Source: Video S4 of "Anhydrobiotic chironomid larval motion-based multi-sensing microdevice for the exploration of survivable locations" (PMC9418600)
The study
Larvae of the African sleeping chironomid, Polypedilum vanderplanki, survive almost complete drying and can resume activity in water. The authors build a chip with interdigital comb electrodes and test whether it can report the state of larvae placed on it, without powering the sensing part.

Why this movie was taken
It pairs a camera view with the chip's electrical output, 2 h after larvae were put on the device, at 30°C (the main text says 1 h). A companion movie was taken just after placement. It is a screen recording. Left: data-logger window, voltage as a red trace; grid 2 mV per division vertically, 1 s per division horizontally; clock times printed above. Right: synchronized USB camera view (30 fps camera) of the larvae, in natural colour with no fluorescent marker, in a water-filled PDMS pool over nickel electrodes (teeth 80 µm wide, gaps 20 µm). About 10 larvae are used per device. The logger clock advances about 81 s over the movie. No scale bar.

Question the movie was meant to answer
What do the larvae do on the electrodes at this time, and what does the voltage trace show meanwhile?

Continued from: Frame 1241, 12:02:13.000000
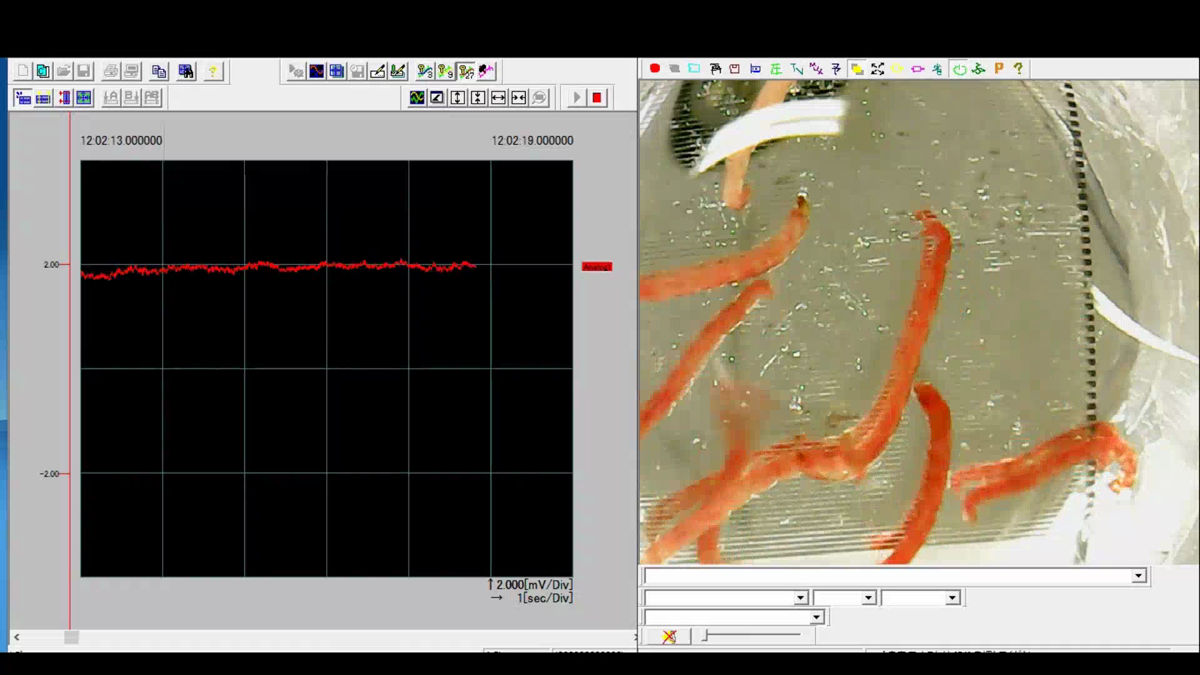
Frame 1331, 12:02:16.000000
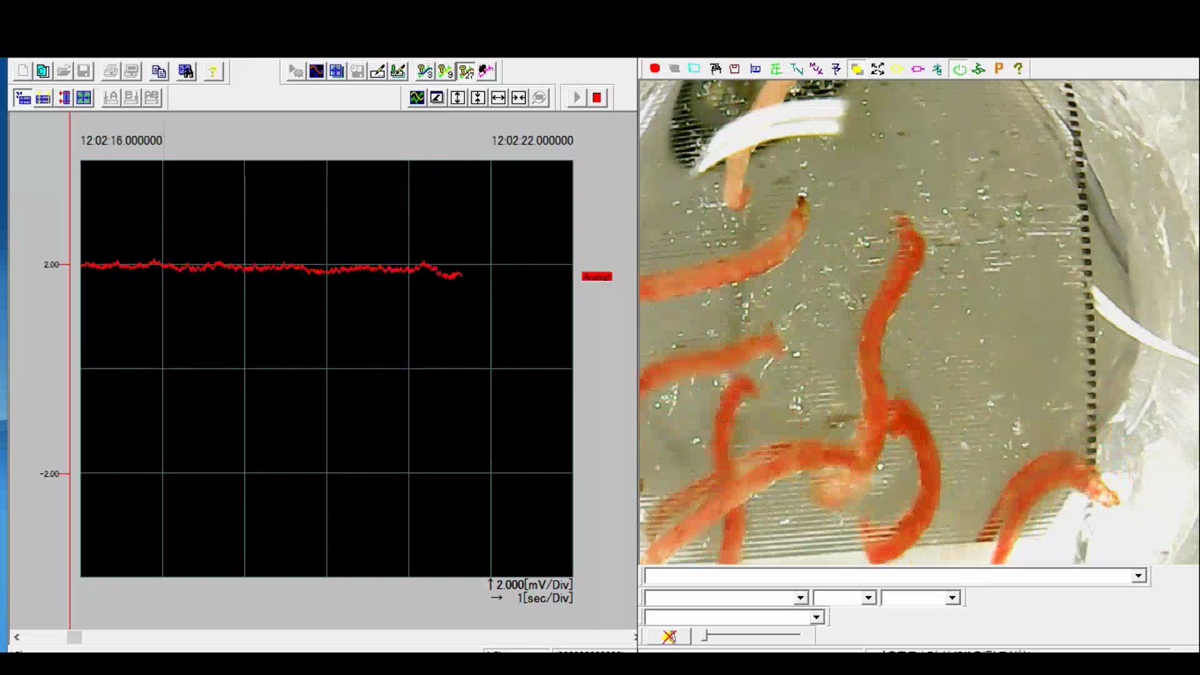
Several larvae now alternate repeatedly between bent and extended postures while part of the body stays put. The larva below the group bows into a C four times in about three seconds, straightening in between, with its upper end beside the lower larva. The lower larva's free body sways between a near-straight lean and an S, while its pale end stays tucked at the slow neighbour's tip. Motor circuits that alternate contraction between the two sides would do this at about this pace. The central larva flicks its hooked end fast enough to smear, once across the slow neighbour, which still barely responds. The right-hand larva swings its inner end down and away. Its second outline is striped by the electrode teeth and ends where they end, so it is most likely a mirror image of a body raised off the metal, not a second larva.

The voltage stays near 1.9 mV, then rises and falls by about 0.2 mV within about 0.3 s. That is sharper than earlier ripples and coincides roughly with the third bow, but the first two bows left no such fall, so its source is unclear.

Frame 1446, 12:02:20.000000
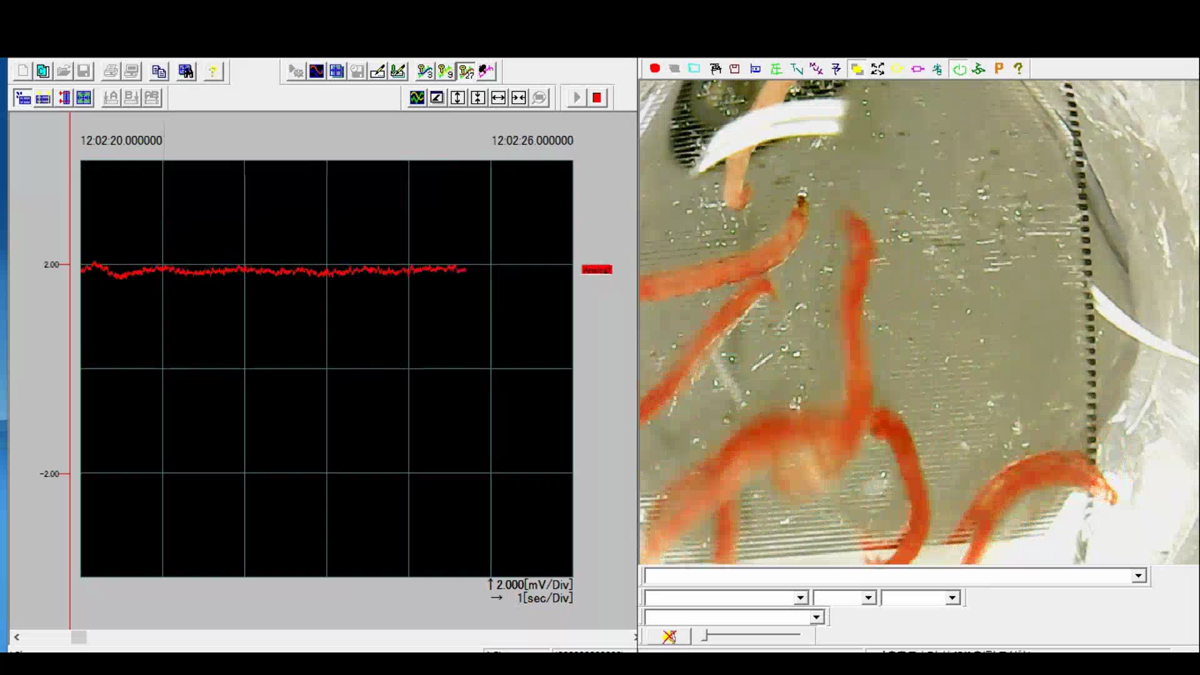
The larvae now divide between holding a posture and moving fast. The central larva is the quickest: its free part folds onto the slow neighbour, stands up again, then lies along it and slips largely behind or over it, all within about three seconds. At the end the neighbour's arch smears and looks redder, so either the central larva is sweeping across it or the neighbour itself is finally moving.

The left-edge larva swings up early on, then keeps its hooked tip almost still while the body behind straightens, probably through sustained muscle tone. The lower larva sways only slightly while its pale end repeatedly curls and uncurls, perhaps re-gripping or probing. The larva below slows its repeated bowing and eases into a shallower arc.

The voltage fall has reversed within about half a second, back to about 1.9 mV, and the larva's next bow has no equal fall. A brief movement transient or electrode drift remains possible. The central larva's later movements leave only ripples of about 0.1 mV.

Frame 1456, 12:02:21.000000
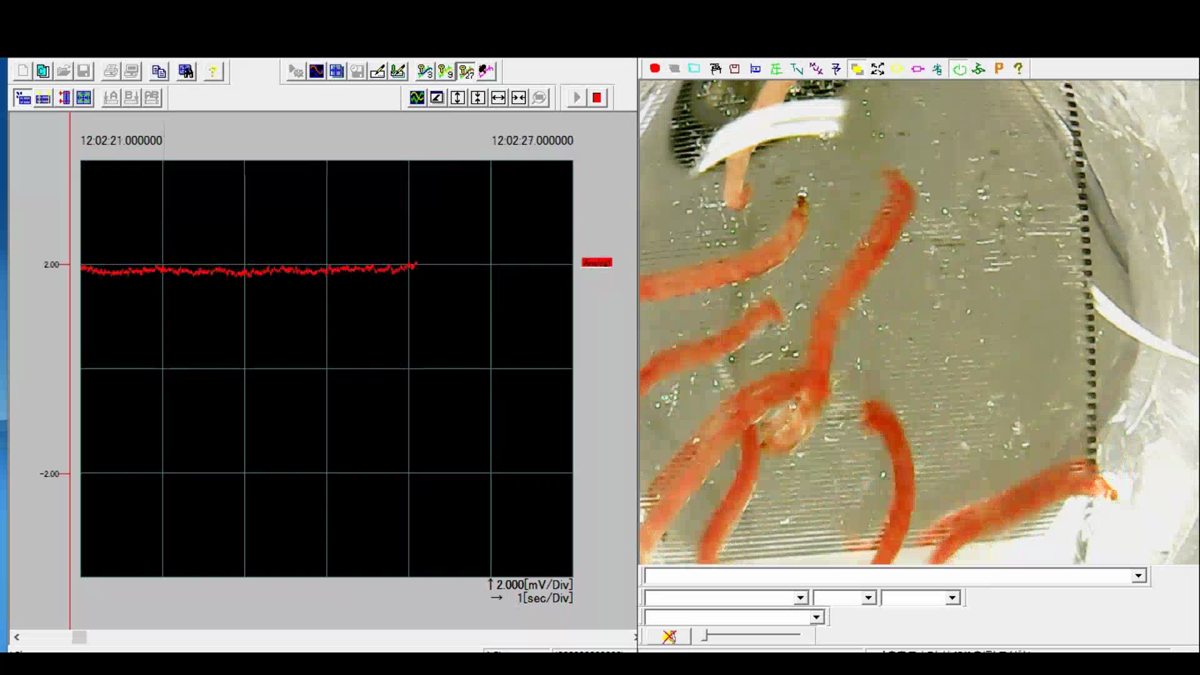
The tangled larvae move as a group here. In less than half a second, the lower larva swings from upright to a strong lean, its tip straightening and then hooking over, while its lower body and pale curled end shift together toward the left-edge larva. The slow neighbour's arch moves the same way, so the earlier smear included real displacement of its body. It may have contracted its own muscles or been dragged by the larvae overlapping it. It is therefore not fixed in place, though its responsiveness remains untested.

As the cluster moves off, a gap opens beside the larva below, whose upper end stays nearly in place, so their contact was not a lasting grip. The right-hand larva flattens its arch, probably by relaxing the shortened side, with its outer end still at the border. The left-edge larva resumes bending behind its hooked tip.

The voltage rises by a little over 0.1 mV, to 2.0 mV, within about 0.3 s as the cluster moves, its highest level for several seconds. The match in time is suggestive, since many bodies moved at once, but it is a single event.

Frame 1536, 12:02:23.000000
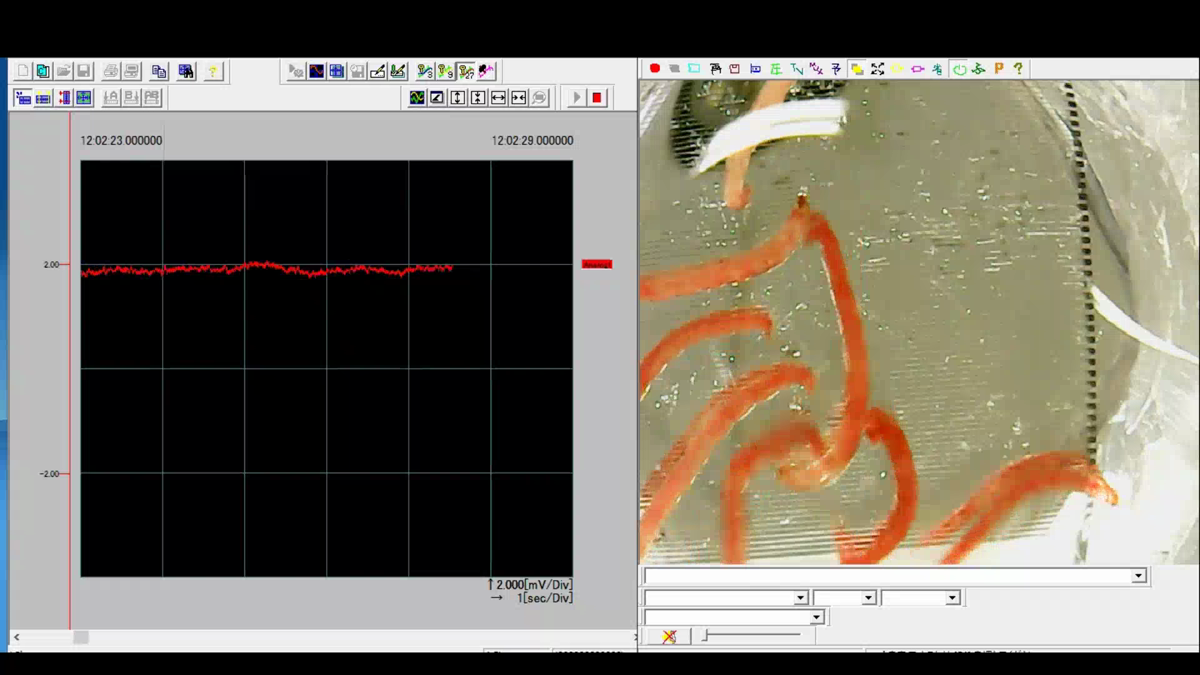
Several larvae now alternate bent and extended postures at similar rates. The larva beneath the slow neighbour's arch, possibly the central larva re-emerging, hooks over, straightens, bends, straightens and bends again within about 2.5 seconds. The right-hand larva alternates between an arch and a flatter line, its outer end still at the border. Each nerve cord probably drives opposite body walls in turn; similar timing does not show that the larvae coordinate.

The lower larva sways as its pale end uncurls and recurls, then leans until its upper tip meets or overlaps the dark-tipped larva, which shows no visible response. The slow neighbour's tip hooks and separates from the lower larva. That favours contraction of its own muscles, though release from the tangle could contribute, so "barely responsive" undersold it.

The voltage falls by nearly 0.2 mV within about half a second once the cluster has shifted, then rises and falls by about 0.1 mV, roughly once a second, around 1.9 mV. That resembles the bending rate, but similar ripples accompanied quite different movements, so coupling stays unproven.

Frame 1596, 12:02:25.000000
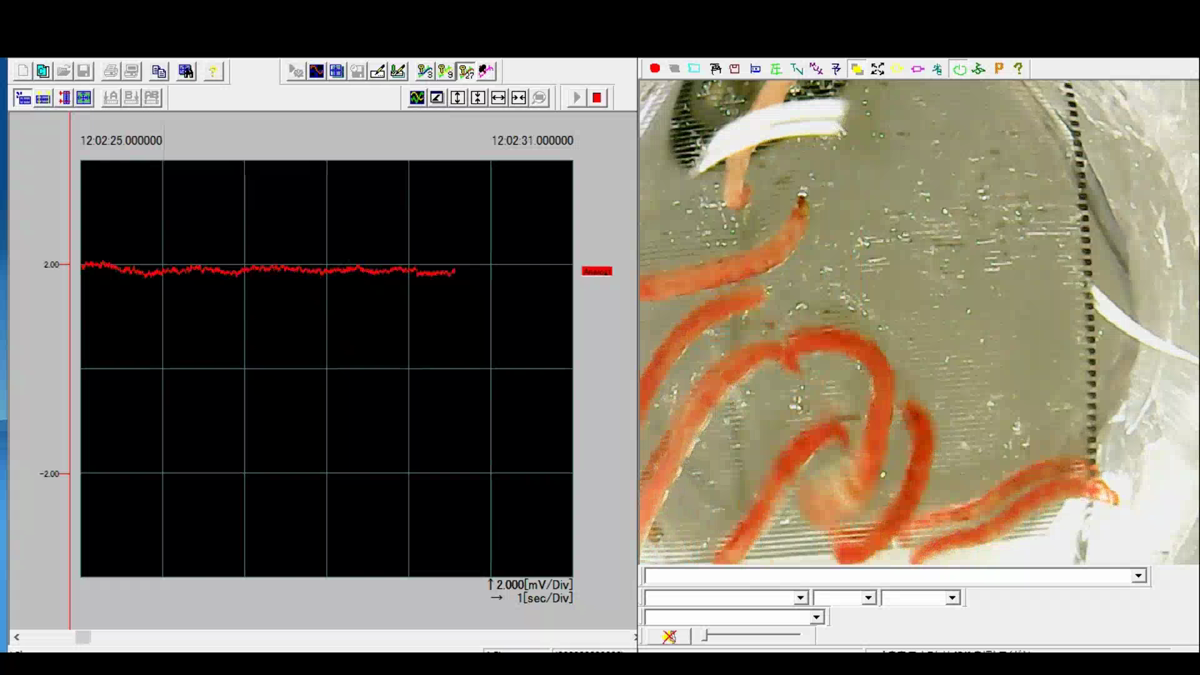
The lower larva makes the clearest move, going from full extension to a tight coil. It holds its tip against the dark-tipped larva for over half a second, then backs off and hooks. Within about another second it bends through an S and rolls into a ring, before opening into an arch whose tip meets the slow neighbour's. Strong shortening along one body wall, followed by its release, would do this. Its pale end smears repeatedly, so it is probably beating quickly rather than gripping. The dark-tipped larva holds still throughout, so even sustained apparent contact evokes no visible response.

The larva beneath the arch and the larva below keep alternating between hooked and straighter postures, roughly in step at times. Mechanical jostling or chance could explain that. The left-edge larva straightens and lifts its tip.

The voltage ripples by about 0.1 mV around 1.9 mV, then runs almost flat near 1.83 mV while the lower larva coils. The size of a body movement therefore does not predict the size of the signal, perhaps because what counts is motion close to the metal.

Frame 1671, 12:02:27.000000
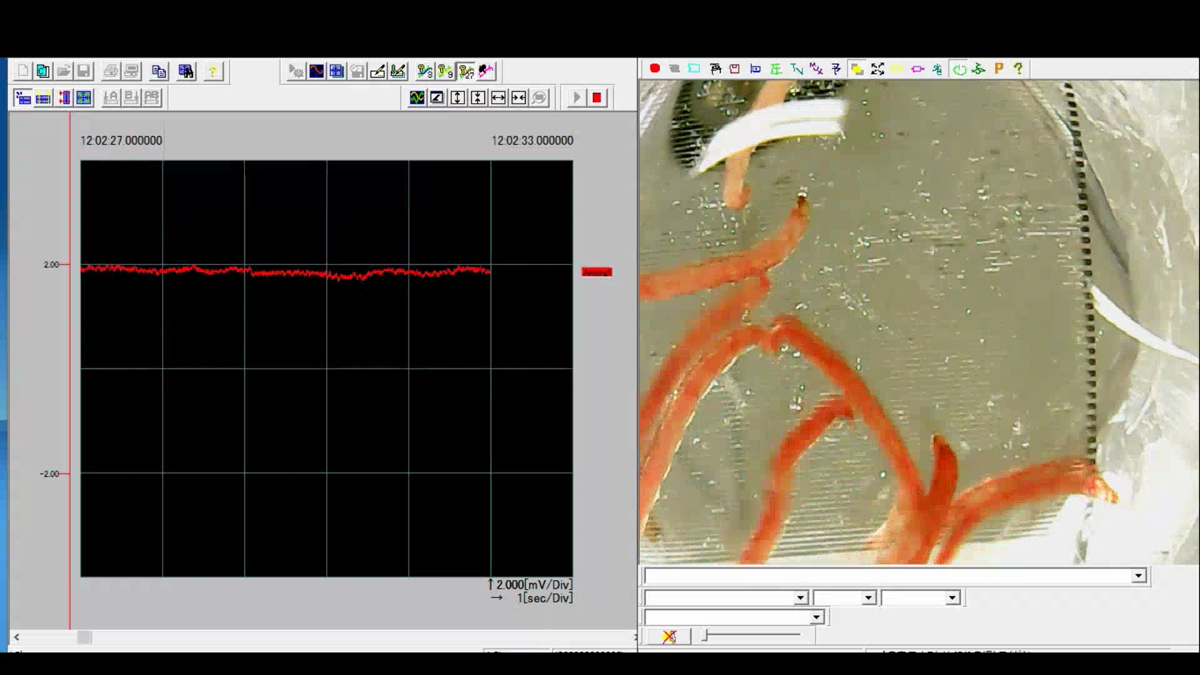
The lower larva changes from bending to holding. Within about half a second its arch relaxes into a long, gently curved slope, and its upper tip then stays against the slow neighbour's tip for roughly two seconds. Proleg or mouthpart grip between them could explain this, but resting contact would look the same. Its pale end has moved away from beneath the arch and is still fan-shaped and smeared, supporting rapid beating rather than gripping.

The larva beneath the arch does the opposite: it hooks sharply, extends into an S, hooks, extends and hooks again, its tip finally reaching the lower larva. Repeated one-sided contraction and release of body-wall muscle fits this. The larva below draws back its upright end, then tilts its dark tip outward. The left-edge larva's tip touches the dark-tipped larva, which still does not respond.

The voltage dips to about 1.75 mV as the lower larva's arch relaxes and the other larva hooks, climbs to 1.9 mV, then dips by about 0.1 mV twice more, roughly a second apart. The pace resembles the hooking, but with several larvae moving at once the dips cannot be assigned to one of them.

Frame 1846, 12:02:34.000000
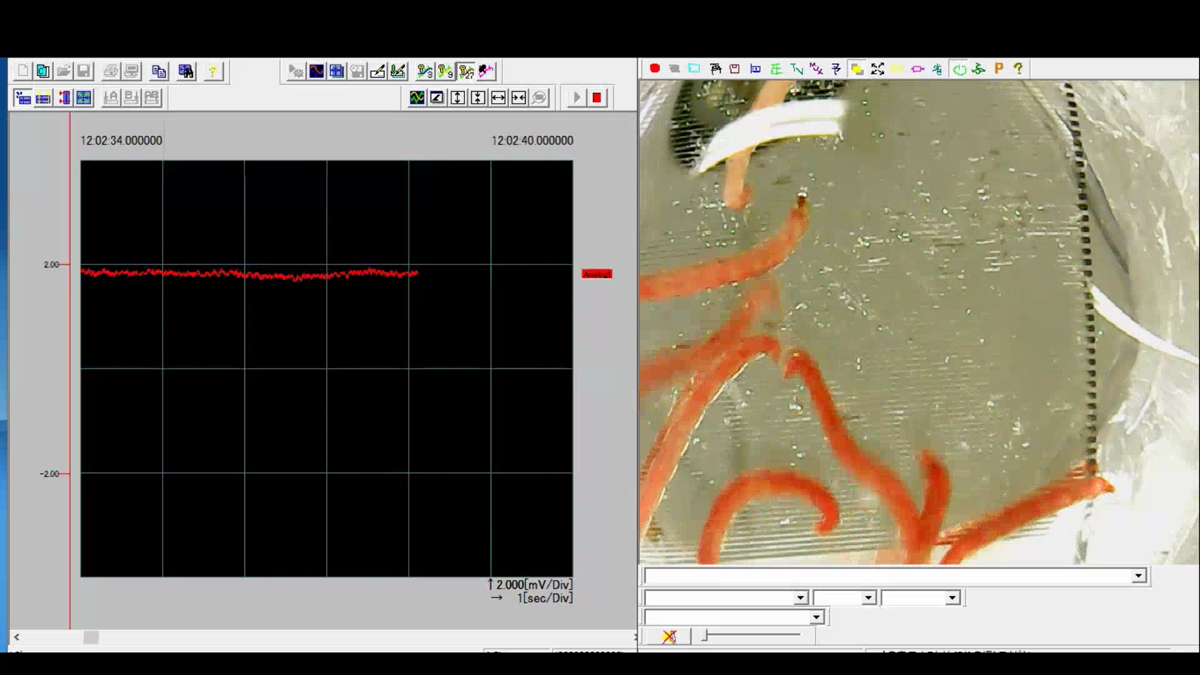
The larva beneath the arch switches from repeated hooking to holding. Within about a second it folds from its upright reach into an arch, its tip smeared, then keeps that shape with a curled tip for over four seconds. Holding a curve that long probably needs sustained tone in the muscles along one side.

The lower larva does the reverse: its body bows into a C, straightens, bows again and settles into an S, while its upper tip stays beside the slow neighbour's. A small gap opens between the tips later, so a firm grip is unlikely. When its pale end swings clear it still looks frayed, so attached silk, debris or shed cuticle could explain it; I leaned too heavily on rapid beating.

The left-edge larva leaves the still dark-tipped larva, drops onto the slow neighbour and lifts again, while the right-hand larva straightens.

The voltage has drifted down to about 1.85 mV, with ripples of about 0.1 mV. A broad dip to about 1.73 mV comes while most bodies are holding their postures, so slow swings also arise without an obvious movement.

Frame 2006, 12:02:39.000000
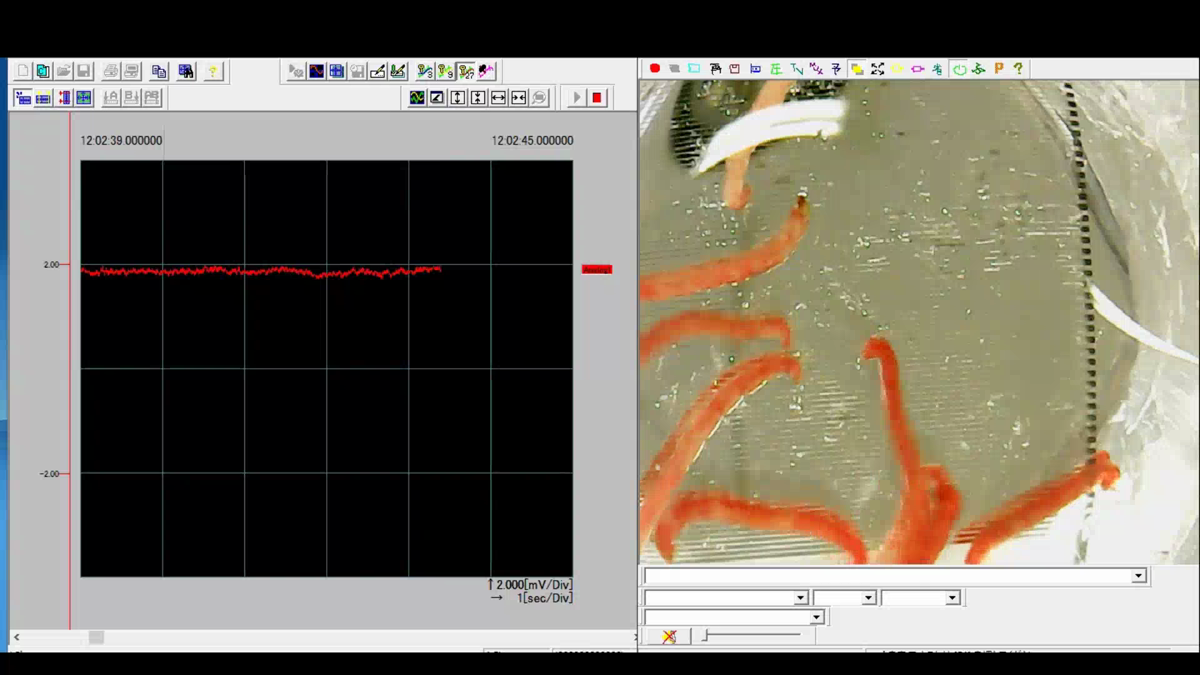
The lower larva gives up its place beside the slow neighbour: within about a second its upper tip swings away to an upright stance, and it stays clear, swaying between upright and leaning with the tip hooked. That clean separation supports contact without a firm grip. Its body stays extended while only the lean changes, so muscles near its base probably do most of the bending while haemolymph pressure stiffens the rest.

The larva beneath the arch ends its long hold, unrolling in under a second until its tip reaches the lower larva, then hooking and flattening several times. Finally its left part curls into view as the other end slips away, so it has probably slid lengthwise rather than only bent.

The left-edge larva alternately rests along the slow neighbour and rises to the dark-tipped larva; those two barely move. The right-hand larva briefly curls its inner end.

The voltage stays near 1.9 mV with ripples of about 0.1 mV, so neither the separation nor the sliding registers distinctly.

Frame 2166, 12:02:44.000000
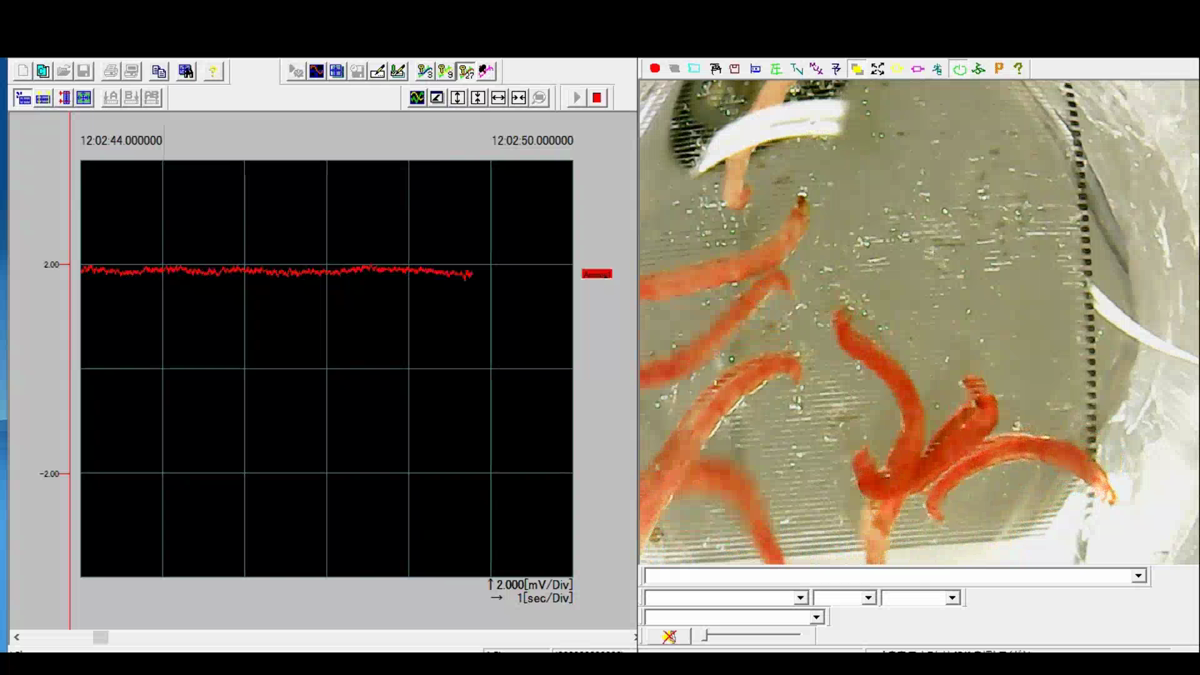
The lower cluster relocates together while larvae at the left barely change their places. For roughly three seconds the lower larva stands almost straight, only unhooking its tip. It then bends sharply toward the larva below and whips back, and in the last second or so its base and the larva below rise together into view, before it bows into an S. Strong one-sided shortening at the start of the move could have pulled the overlapping partners along, so the shared movement need not mean that each is crawling. A red hooked end, probably the larva below's, lies over a pale, frayed stalk that looks continuous with the lower larva's body. The pallor could mean less haemoglobin-rich haemolymph there, or attached silk or loosened cuticle.

The right-hand larva arches, bringing its inner end to the cluster while its outer end stays near the border, probably by one-sided contraction. The left-edge larva repeatedly flattens and reaches the dark-tipped larva, which, like the slow neighbour, hardly moves. The larva beneath the arch straightens, then bows.

The voltage stays near 1.87 mV with ripples of about 0.1 mV. A rise to 1.94 mV comes near the sharp bend, too small to separate from the other ripples.

